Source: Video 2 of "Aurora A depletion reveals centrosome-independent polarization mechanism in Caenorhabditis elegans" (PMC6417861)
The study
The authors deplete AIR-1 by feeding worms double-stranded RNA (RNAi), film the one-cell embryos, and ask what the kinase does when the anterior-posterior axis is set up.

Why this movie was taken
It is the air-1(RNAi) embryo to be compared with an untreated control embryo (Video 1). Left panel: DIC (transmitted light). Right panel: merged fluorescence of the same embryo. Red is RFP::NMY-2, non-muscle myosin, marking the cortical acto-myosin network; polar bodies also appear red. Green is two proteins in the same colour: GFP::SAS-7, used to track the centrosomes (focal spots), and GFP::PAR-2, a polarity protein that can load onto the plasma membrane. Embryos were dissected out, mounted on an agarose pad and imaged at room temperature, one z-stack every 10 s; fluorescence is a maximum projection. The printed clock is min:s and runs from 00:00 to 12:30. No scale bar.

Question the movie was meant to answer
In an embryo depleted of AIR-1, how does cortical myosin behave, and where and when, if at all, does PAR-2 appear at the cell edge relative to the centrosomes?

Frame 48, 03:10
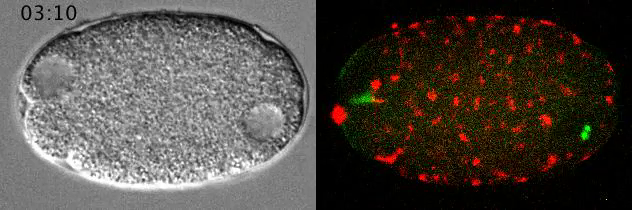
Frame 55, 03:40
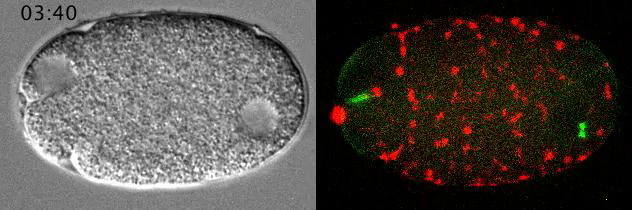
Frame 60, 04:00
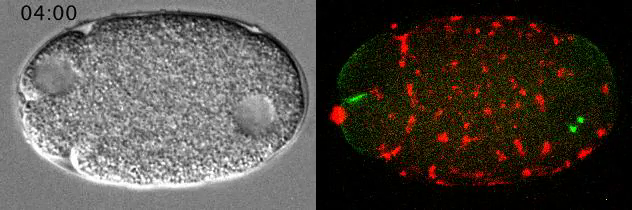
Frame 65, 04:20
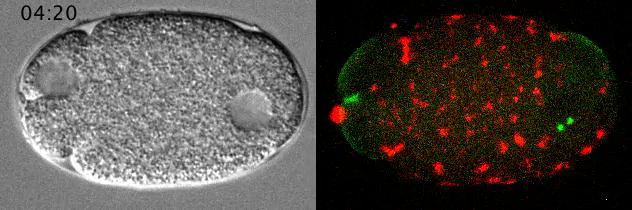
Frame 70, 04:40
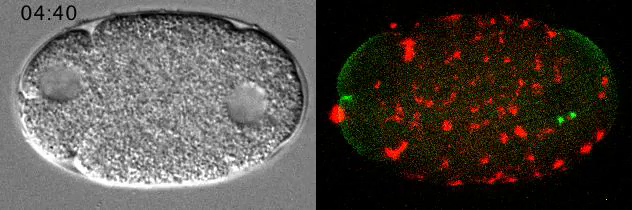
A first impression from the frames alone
The crosswise NMY-2 stream may be a lateral flow or sheared rotation, not rigid rolling. Seen: from about 03:10 to 07:20 the facing midcell NMY-2 foci move together across the cell, away from the flank where the centrosomes began. The polar body stays put, so the eggshell is not turning. Patches at the lower maternal fold and the posterior fold opposite the centrosomes stay in profile for minutes, although a rigid roll of several micrometres should carry them out of it. No opposite-moving population stands out in the projection. Known: rolling moves near and far surfaces in opposite directions, whereas a flow from one flank to the other moves both the same way. In active-torque models, a mirror-symmetric myosin band should make counter-rotating halves, not a uniform drift. Inference: the cortex may slide differentially, or flow laterally away from the centrosome-side flank as a misoriented symmetry-breaking response. Against the second idea, myosin persists on that flank.

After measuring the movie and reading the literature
Cortex of one AIR-1-depleted embryo drifts sideways, unevenly
In one AIR-1-depleted worm embryo, surface myosin spots travel together across the cell for about nine minutes, roughly twice as far at the posterior as at the anterior, and some spots at the cell edges move the opposite way, which suggests, without proving, that the surface is slowly and unevenly rolling inside its shell.

The first reader was right that myosin foci facing the viewer stream crosswise. In this one embryo, 221 of 255 central track segments move away from the lower, centrosome-side flank between 3 and 7.5 minutes, and 20 move back. The stream is present from the first minutes, is most coherent at four to six, and fades after ten. Landmarks on the eggshell shift 6-7 pixels in the film, while posterior cortex advances about 61 pixels in under five minutes.

Is it a roll, or a flow from one flank to the other? The deciding test, near and far cortex measured separately, cannot be run on a maximum projection. A roll sends the two faces opposite ways. At mid-width almost nothing moves back (4 of 97 tracks), but at the flanks 16 of 54 do. This is not flow along the curved outline: after correcting for that, 6 of 26 top and 10 of 28 bottom tracks still move back, each more often than the middle, and at the speed of the forward flank tracks. Kymographs show traces bending round at both edges. I read these as foci passing the cell's equator. Evidence against counts too: 21 of 54 flank tracks move forward, the control has a similar share of downward flank tracks (16 of 56) when it has little net drift, and the dimness of the returning foci is confounded with their position. I therefore put rolling at about 60% and lateral flow at 25%. The reader's retention argument against rolling fails, since a patch should stay in profile about four minutes at this speed.

The motion is not rigid. Posterior cortex advances about twice as far as anterior, and the gradient survives correction for local radius. The reader's sheared-rotation reading is thus partly supported.

The control drifts only briefly, more slowly and the other way, as published wild-type chirality predicts for an unmirrored image. An image flip cannot be excluded, so handedness is untested, as are the cause and any role of AIR-1. The two air-1(RNAi) chamber movies do not show the stream but are poor tests.

The paper does not report it: its velocity analysis keeps only the long-axis component, and Figures 1, 2, 3, 8 and the opened supplements show polarity scores, axial kymographs or pole-to-centre flows. Net-rotating flows are known in P/EMS cells, counter-rotation in zygotes and compression-induced rotation in cytokinesis. This adds one embryo to a known kind.

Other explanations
1. Lateral flow away from the centrosome-side flank, a misoriented symmetry-breaking response (25%). For: direction fits; starts early and in the posterior half (0-180 s); unequal advance across the width; no return stream at mid-width. Against: foci keep arriving from the lower edge rather than clearing there; PAR-2 loads at the poles; 16 of 54 flank tracks move the opposite way at stream speed. That count is weakened by the control's 16 of 56.
2. Rigid rolling (5%). For: flank reversals. Against: anterior advance is about half the posterior after radius correction. Flank retention does not count against it.
3. Counter-rotating chiral flow alone (5%). Against: both halves move the same way. A chiral part on top of a net roll has the wrong sign relative to the control, unless the image was flipped.
4. Flank reversals as AP flow along the curved outline: tested and not supported. Fold remodelling at the flanks: not excluded for the short bottom tracks.
5. Stage, mounting or eggshell motion (1%): landmarks move 6-7 px in 12.5 min; foci move 50-60 px in under 5 min.
On cause, compatible with any of these: compression or mounting unrelated to AIR-1 is at least as likely as AIR-1 loss; neither was tested.

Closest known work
Nearest opened: PMC7394549 (passages): net-rotating flows with both halves in one direction in dividing P/EMS cells, linked to myosin asymmetry. Same pattern; here it is the polarizing zygote and graded along the axis.
PMC4269833 (passages): chiral counter-rotation in the polarizing wild-type zygote, vc -2.9 um/min; predicts counter-rotation for a myosin stripe; cites Schonegg 2014 for whole-cell rotation at division. Same stage and similar speed; here both halves go the same way.
PMC6803361 (passages): compression-induced rotational flow in cytokinesis, dependent on astral signals. Different stage.
PMC13630317 (passages): lateral symmetry breaking and axis convergence; the lateral-flow rival, with PAR-2 domain moving to a pole.
PMC6226289 (word search): RNAi screen of AP and chiral flow; no air-1 match. PMC9799973 (word search): no match for rotation, chirality or lateral.
Not opened: Schonegg 2014, Singh and Pohl 2014; PMC8157923 unavailable.
What is left as new: one bipolar air-1(RNAi) zygote with a long same-direction crosswise drift during polarization, graded along the axis.

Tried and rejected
Stage or eggshell drift as cause. DIC patch correlation: at most about 0.6 px/10 s, mixed, uninformative. Flank retention as evidence against rolling: expected residence is minutes. AP flow along the curved outline as source of flank reversals: excess survives correction, central-only tracks and two other radii. Focus brightness as a depth cue: dimmer as expected but confounded with edge position. Control flanks as a clean null: mixed, and 16 of 56 down in the late period, which counts against using the flank fraction alone. Triangular-chamber movies as replicates: few tracks, other geometry.

